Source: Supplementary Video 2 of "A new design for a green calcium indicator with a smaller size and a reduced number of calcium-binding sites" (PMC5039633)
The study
The authors engineer a single-fluorophore green calcium sensor, NTnC, and compare it with the standard sensor GCaMP6s in purified protein, cultured cells, cultured neurons and mouse cortex.

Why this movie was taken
It is the GCaMP6s control recording for imaging in a freely moving animal; Video 1 is the NTnC counterpart. An adult male C57BL/6 mouse received AAV-CAG-GCaMP6s in layer 2/3 of the left primary visual cortex, and a lens probe was lowered to 150 µm. Left panel: green fluorescence through an nVista HD head-mounted miniature microscope, displayed as relative change (ΔF/F), captured at 20 Hz; GCaMP6s gets brighter when calcium rises. Right panel: synchronous camera view of the mouse, carrying the microscope, in a 24 × 29 cm cage. Sessions lasted 5 min; how much of one this file covers, and its playback speed, are not stated. No clock, scale bar or sensor label is visible in the frames shown. Identification rests on the caption and file order; if the files were swapped, the sensor would be NTnC, and the direction of brightness change should not be assumed.

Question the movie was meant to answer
Does fluorescence in the visual cortex change over time while the mouse explores, where in the field, and in what way?

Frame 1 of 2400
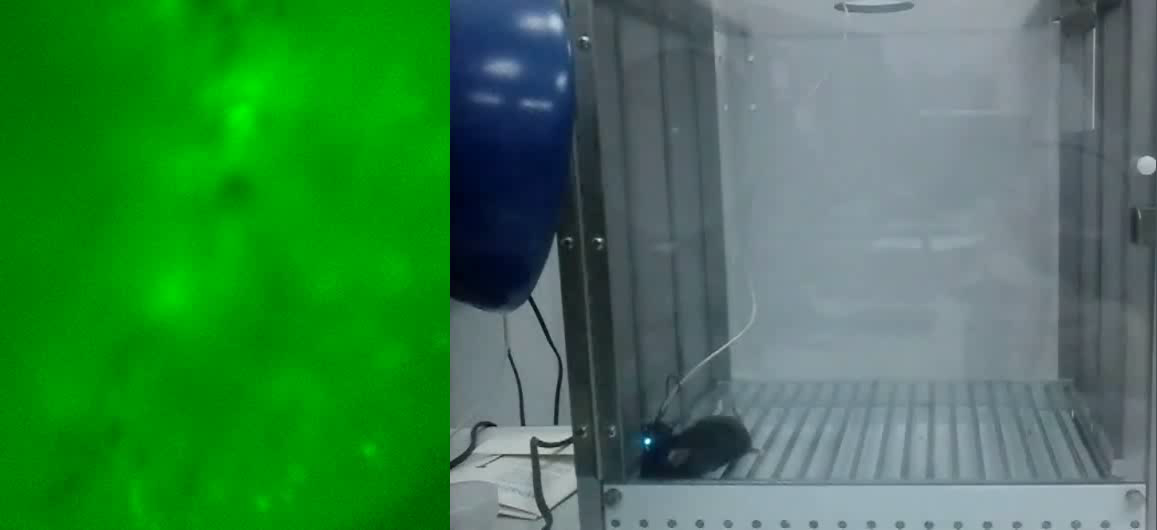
Layer 2/3 neurons of the mouse's primary visual cortex are being watched while it moves freely. These are mostly excitatory pyramidal cells, with inhibitory interneurons among them, and they combine visual input relayed largely through layer 4 with signals about movement and arousal. When such a neuron fires, voltage-gated channels admit calcium, which binds the calmodulin part of GCaMP6s and brightens it. In other recordings this slow sensor rises over roughly a hundred milliseconds or more and decays over about a second, so it reports bursts better than single spikes. The CAG promoter is not neuron-specific, so some signal could come from glia. The experiment asks which spots change, and whether they change separately or together, as the animal explores.

At the start, the mouse is low in a cage corner with the microscope lit on its head. Its cortex shows a few brighter, soft-edged patches and small spots on a diffuse glow, which probably combines neuropil and out-of-focus cells because one-photon imaging sections depth poorly. The brighter spots may be somata with raised calcium, but one ΔF/F frame cannot separate activity from uneven expression or imperfect normalization. The dark round gap is possibly a blood vessel. No response can be claimed yet.

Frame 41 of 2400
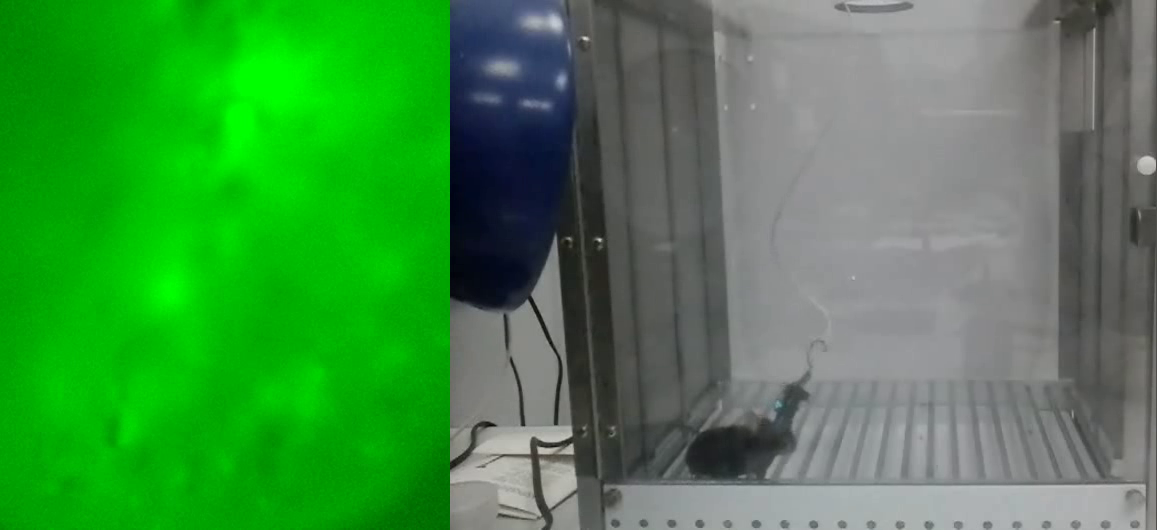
Activity in the visual cortex probably rises as the mouse turns out of its corner and lifts its head, though not all at once. The compact spot beside the dark gap, perhaps one soma or a few overlapping ones, brightens first, while the animal is still in the corner. The diffuse glow rises across much of the field around the turn, then the broad patch next to that spot keeps strengthening, and the spot on the far side of the gap brightens late. These staggered rises suggest separate local calcium signals on top of a shared one.

In other mouse studies, movement and arousal raise visual cortical activity through neuromodulators and motor-related inputs, and turning also sweeps the scene across the retina. Either could drive the shared rise, much of it in neuropil. Brain displacement could contribute: the small peripheral spots fade and a dark slit gains a bright edge, suggesting a focus or position shift. One turn cannot establish cause.

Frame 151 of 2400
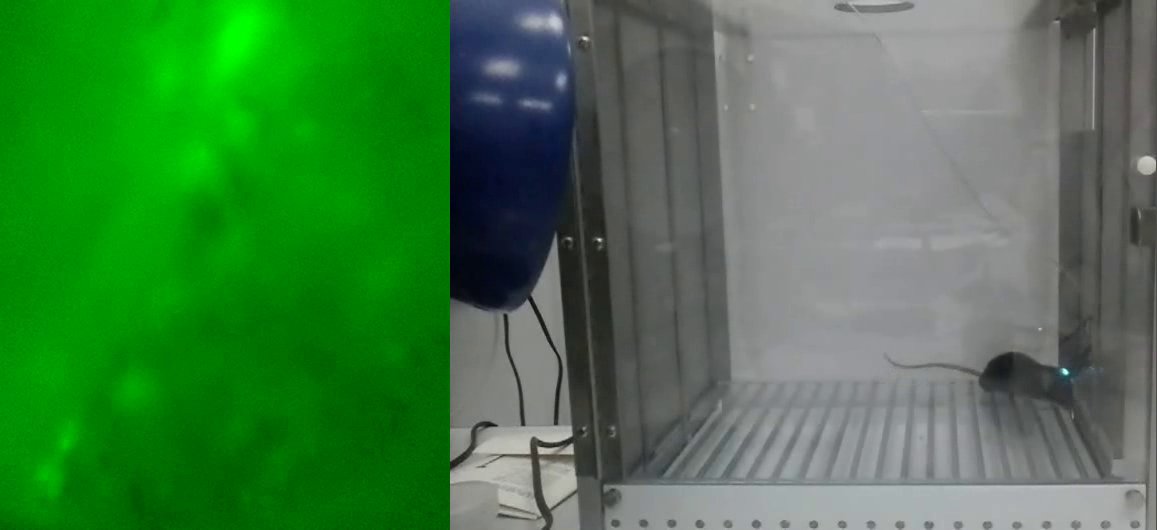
The shared calcium rise in the visual cortex peaks while the mouse is still turning near its starting corner, then subsides as it crosses the cage and reaches the opposite wall. Locomotion alone therefore does not predict the glow, which weakens a simple running explanation. The changing view, or brief arousal at the turn, remains possible. Falling glow probably reflects reduced firing in many cells and their neuropil, with calcium being pumped out and unbinding from GCaMP6s. Increased blood absorption could also darken it.

Local signals follow different courses. Several small peripheral spots flare near the peak and soon fade, consistent with brief bursts in separate cells. A cluster near the dark slit brightens then too, but outlasts them, and the neighbouring soft spot stays visible as its surroundings darken. The spot beyond the gap fades late, while the broad patch shrinks to a narrow streak. Such different timing argues against a uniform illumination change, though local focus shifts remain possible.

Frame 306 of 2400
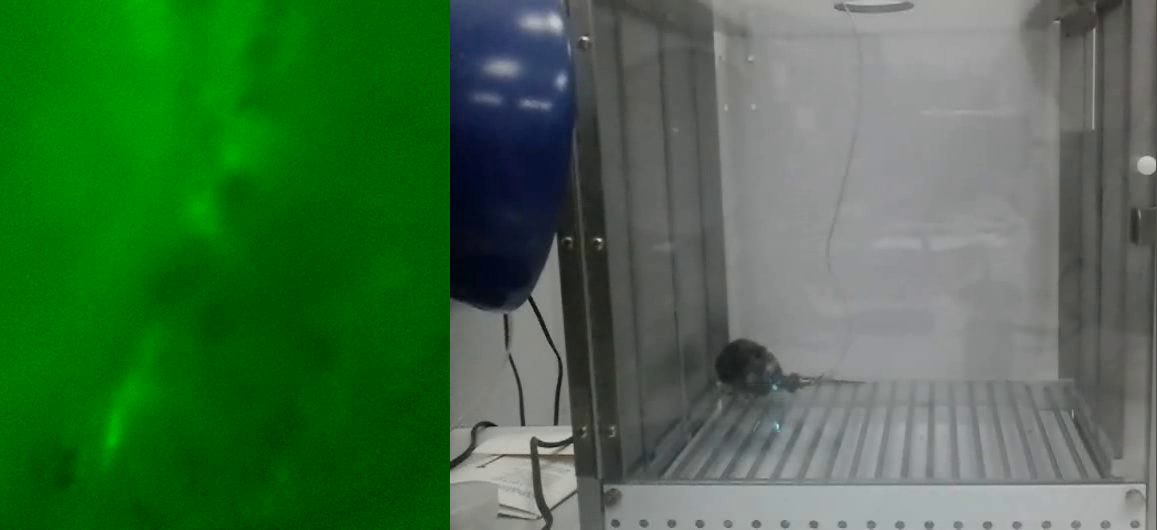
Visual cortical layer 2/3 goes through a second shared calcium rise, probably neuropil and many cells together. The glow dips while the mouse noses along the far wall, recovers as it turns away and lifts its head, and stays high as it crosses back. It then falls sharply, mostly on one side of the field, once the mouse has turned around in the opposite corner. The recovery fits arousal or changing visual input, but the late fall weakens turning itself as a sufficient cause, and this crossing, unlike the first, kept the glow high.

Small peripheral spots brighten during the turn and crossing and then fade, probably brief bursts in separate cells. As the field dims, the spot beside the gap stands out and a narrow streak stays bright, possibly a process or cells along a vessel. However, one dark gap fades while its neighbour darkens, so tissue or focus shifted, and the streak cannot be securely matched to the earlier cluster.

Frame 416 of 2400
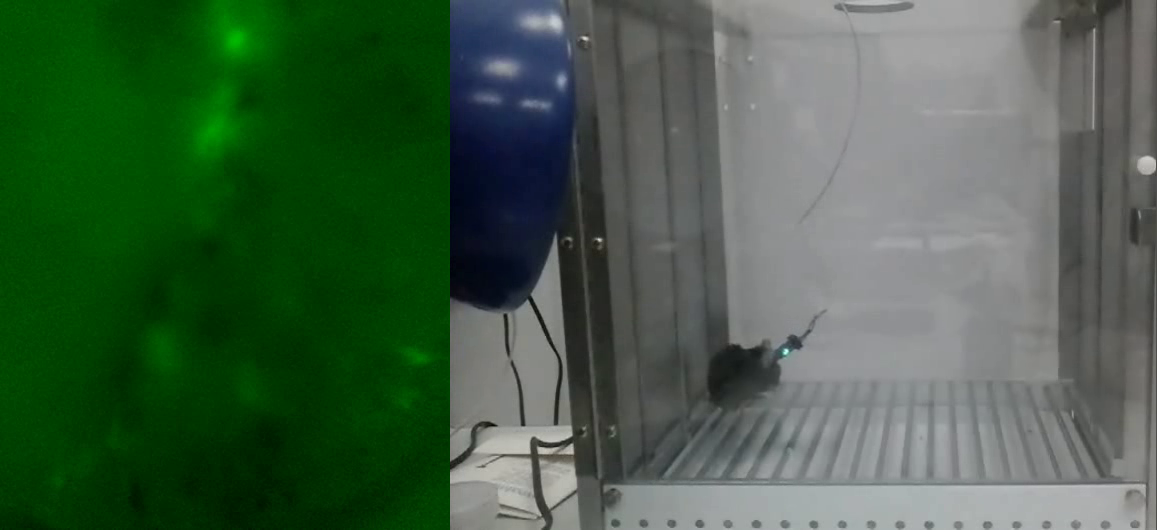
The visual cortex moves from a broad calcium signal to a sparser, local one. The shared glow falls by about two fifths overall, but not steadily: it recovers by about a seventh as the mouse swings its head round toward the side wall, sinks while it noses there, and recovers by about an eighth as it turns back to face the cage. Neither recovery lasts once the animal settles with its head raised. Turning may therefore add some drive, through a changing view, motor-related input or brief arousal, without holding the signal up. The quieter posture afterward fits reduced drive, but arousal was not measured.

Against this dimmer background, one compact spot flares strongly while the mouse is nearly stationary, and a patch next to it brightens as that flare starts to weaken. A few small peripheral spots also brighten late. These staggered rises probably report separate cells or small groups, perhaps responding to the view from this position or to internally generated input. The earlier streak fades during the same period. Several spots and gaps shift together, however, so brain movement or focus may contribute, and cell identities cannot be followed securely.

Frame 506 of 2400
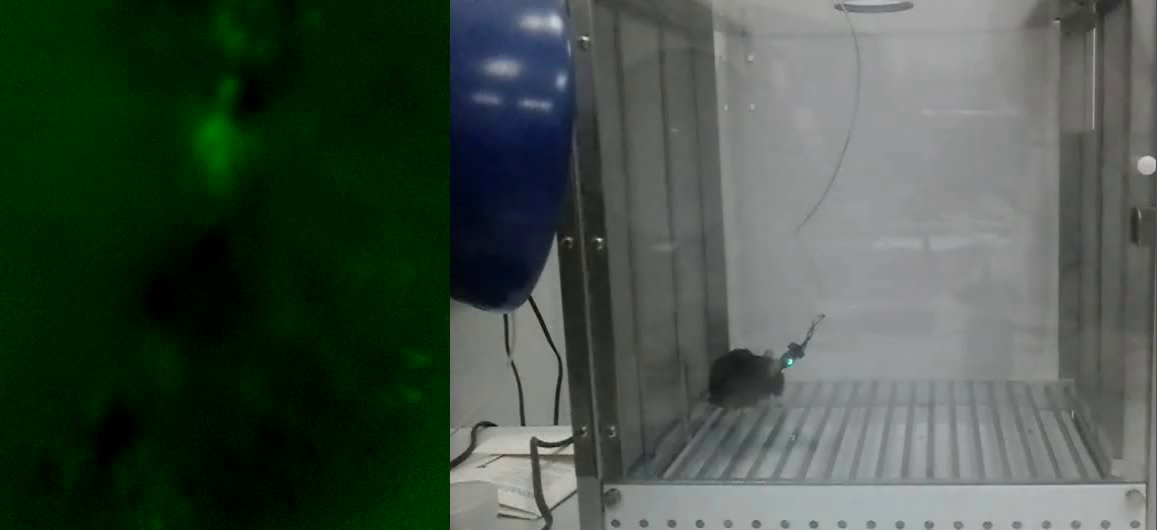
The visual cortex settles further into a low-activity state while the mouse stays almost in place in its corner, making only small head and body shifts. The shared glow falls unevenly, with a partial recovery partway through, and is lowest at the end. With the animal this still, the decline fits waning arousal or motor-related drive and a nearly constant view, with calcium clearance exceeding entry in many cells and their neuropil. Blood absorption could contribute, especially where the dark zone in mid-field deepens and widens.

Local signals do not all follow. The compact spot that flared earlier fades into a loose cluster, as expected when a burst ends. The patch beside the gap dims far less than its surroundings, so it may contain cells that keep firing, or simply brighter baseline tissue. One peripheral spot brightens midway and is gone by the end, probably a brief burst in a cell or small group. The spots at the opposite edge only flicker, which could be focus shifts.

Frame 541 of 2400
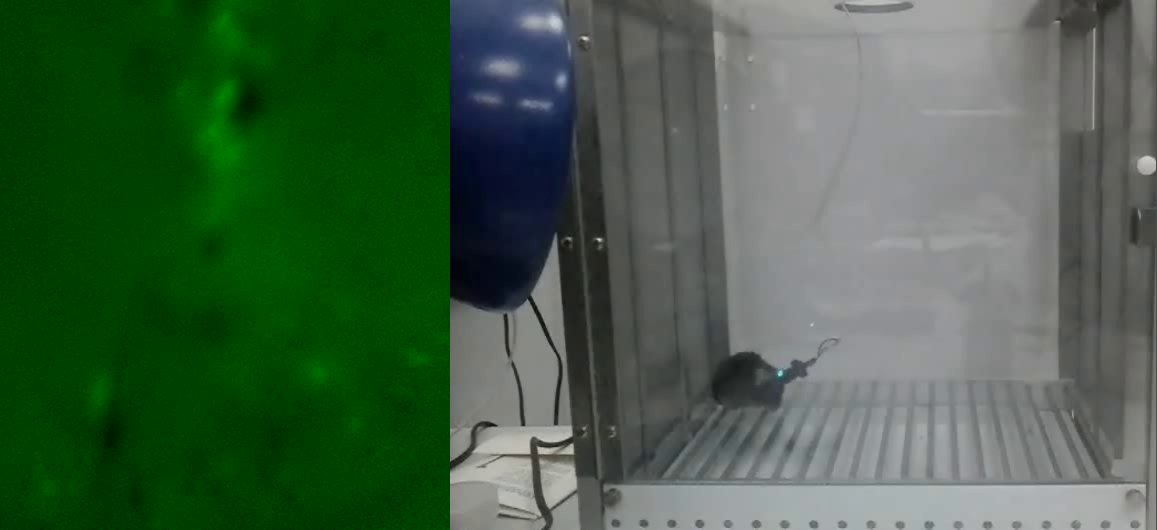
The visual cortex leaves its low-activity state abruptly, with a third shared calcium rise while the mouse stays in its corner, making only small head and posture shifts. The glow stays low at first, starts to recover, then jumps across nearly the whole field and remains high. Walking is therefore not required. A brief arousal change, a small head movement that alters the view, or internally generated input could recruit many cells and their neuropil together. The mid-field dark zone breaks into small gaps as it fills, so most of it was probably dim tissue rather than one large vessel.

Local signals again follow their own timing. An edge spot brightens before the shared rise and then weakens. During the rise, one small spot appears and begins to fade as a neighbour strengthens, consistent with successive bursts in different cells. The patch beside the gap resolves into several smaller spots, perhaps separate cells, although a focus shift could also produce this and contribute to the jump.

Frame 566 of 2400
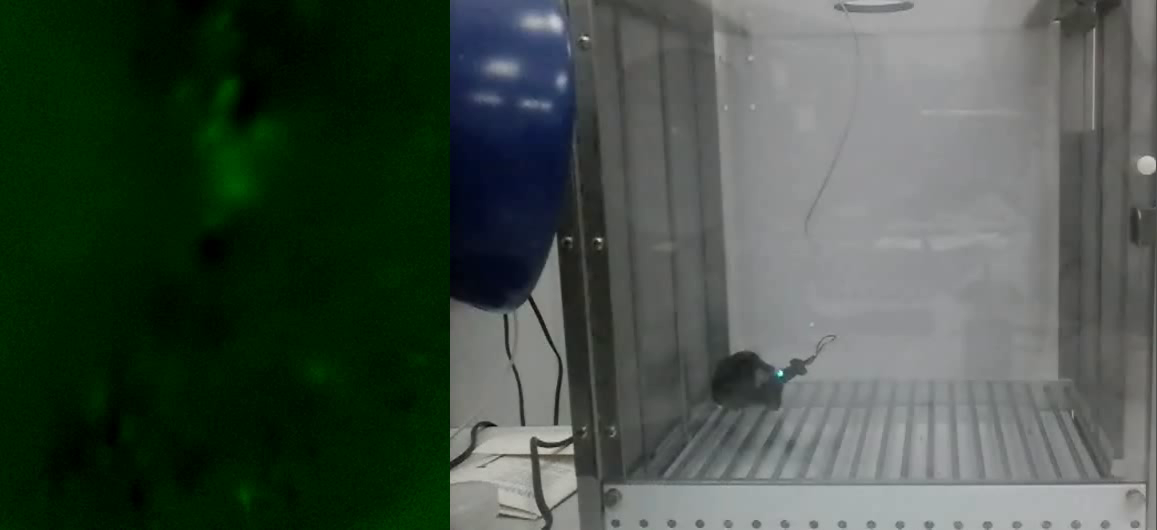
The third shared calcium rise in the visual cortex ends as the mouse sits almost motionless, so the signal both rises and falls without walking or a clear change in posture. The glow declines smoothly over most of the field, consistent with many cells and their neuropil firing less while pumps clear calcium and GCaMP6s slowly dims. A brief arousal or internally generated event would fit, but neither was measured. The gaps deepen and widen, so added blood absorption or a slow focus change may contribute.

The patch beside the large gap declines less than its surroundings, and its parts change at different times. A small spot near the second gap emerges early and then fades, the upper spots weaken gradually, and the lower lobe becomes the brightest part late, as a faint side lobe appears. Activity may be passing between neighbouring cells, though tissue shift could mimic this. One peripheral spot fades with the glow, while another near the field's edge brightens at the end, possibly a separate burst.

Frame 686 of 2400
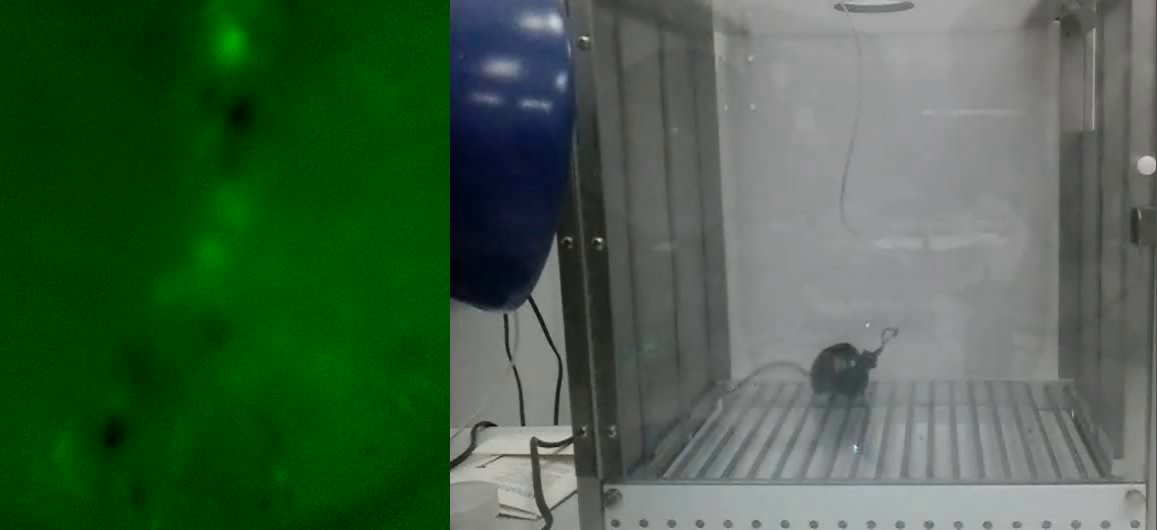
The visual cortex goes through two shared calcium rises, each as the mouse reorients rather than while it walks. The glow jumps as the animal lifts its head in the corner, eases as it stretches out along the wall and moves slowly forward, then jumps again, more strongly on one side of the field, once it has changed posture and heading. This revives head movement, with its sweep of the visual scene or brief arousal, as a possible drive, though earlier turns without a rise show it is not sufficient. The first jump also rearranges spots and gaps, so tissue or focus shift probably contributes.

Between the rises, local signals keep their own timing. The compact spot beyond the large gap strengthens, weakens during the slow advance, then flares with the second rise. A mid-field spot brightens briefly, and a small peripheral one flares just before that rise and fades during it, consistent with a separate burst rather than shared drive.

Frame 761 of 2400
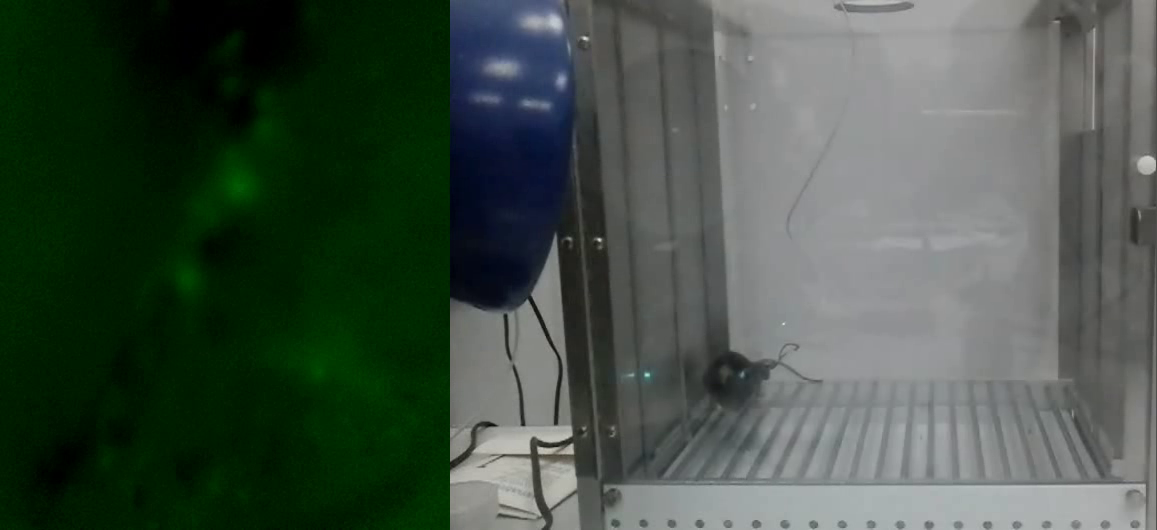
The shared calcium signal in the visual cortex stays high while the mouse reverses direction and walks to the side wall, then collapses as it curls round and settles there. The steepest fall comes during that last reorientation, with a slower decline afterward, so a turn can accompany a fall as well as a rise. This fits a shift from exploration to quieter posture, with less arousal or visual drive and calcium clearance outpacing entry, though neither drive was measured.

Small spots at the field's margins flare together as the animal reaches the wall and fade with or just before the glow, consistent with brief bursts in separate cells. The compact spot beyond the large gap weakens early, and its surroundings become the darkest zone. Late on, two mid-field spots brighten against the falling glow, possibly cells still firing. However, the chain of spots and gaps straightens and then slants again, so a reversible tissue or focus shift may contribute.

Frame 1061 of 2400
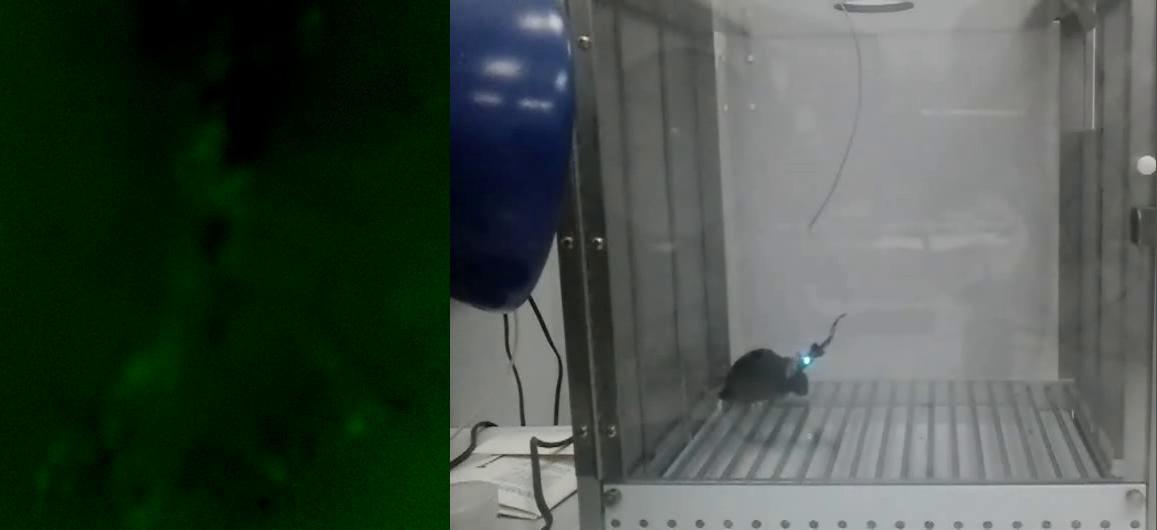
The visual cortex cycles through four shared calcium rises while the mouse stays near the side wall, with its darkest moment so far between the last two. The first rise and fall occur with the animal still curled up and no visible change of posture, so internally generated input or unseen arousal may suffice. The second comes as it turns its head out to face the cage, then decays once it is nearly still. The third comes as it raises its head; afterward the glow sinks until parts of the field reach the bottom of the display, with the animal almost motionless. The fourth begins as it swings its head round and fades once the head is lowered. Three of the four rises thus accompany a head movement, which fits a changing view, motor input or brief arousal, while the falls fit loss of that drive during stillness.

Local signals remain distinct. A mid-field spot stays bright through the first two cycles, an edge spot flares during and after the third rise, probably a burst in a cell or small group, and a mid-field patch brightens with the last rise and then weakens. One compact spot near the upper gap persists at the lowest glow, so it may still be active or simply express more sensor. The chain of spots and gaps straightens after the mouse faces the cage, so brain movement or focus shift probably contributes.

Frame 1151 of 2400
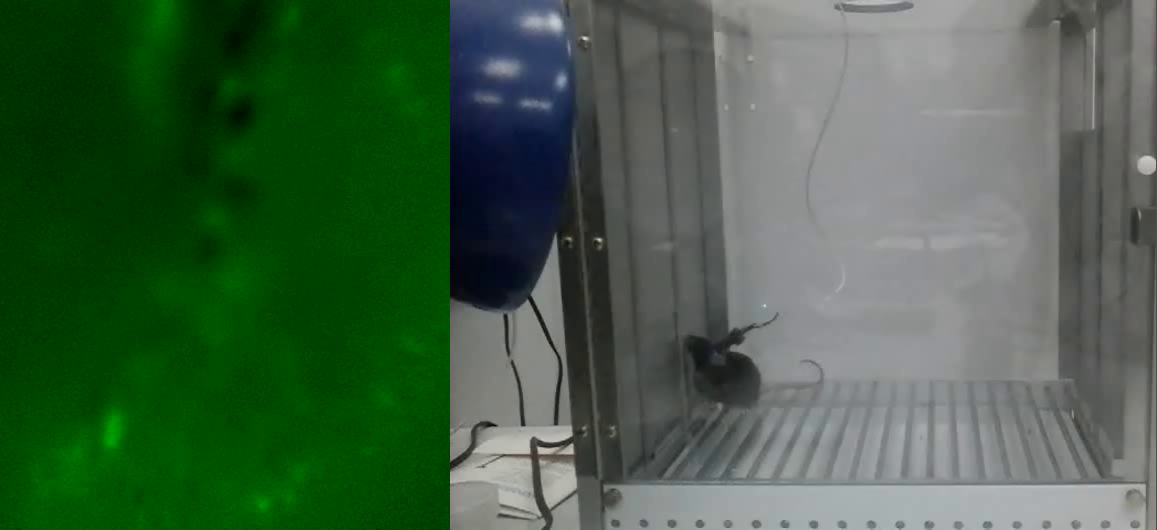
Layer 2/3 of the visual cortex produces its clearest local calcium event so far. The shared glow rises as the mouse lifts its head, then falls while the head is still up, so a raised head does not by itself sustain it. Against that dim background, one compact, soma-sized spot in mid-field flares until it is about four times as bright as its surroundings, and small spots near one margin flare with it. The marginal spots fade first. The compact spot stays bright as the head drops, then fades gradually during the turn, its contrast halving in about twenty frames. Because it keeps its place while the background first falls and then rises, it is probably one neuron bursting, with GCaMP6s's slow decay or continued firing prolonging its signal.

The shared glow jumps as the mouse lowers its head, levels off through the turn, and becomes highest as it starts to stretch up against the side wall, consistent with renewed arousal, motor or visual drive. A narrow spot between the earlier marginal ones appears after the turn and persists, probably another cell's activity. The gaps near it change little, but those farther away rearrange, so focus shift may still contribute.

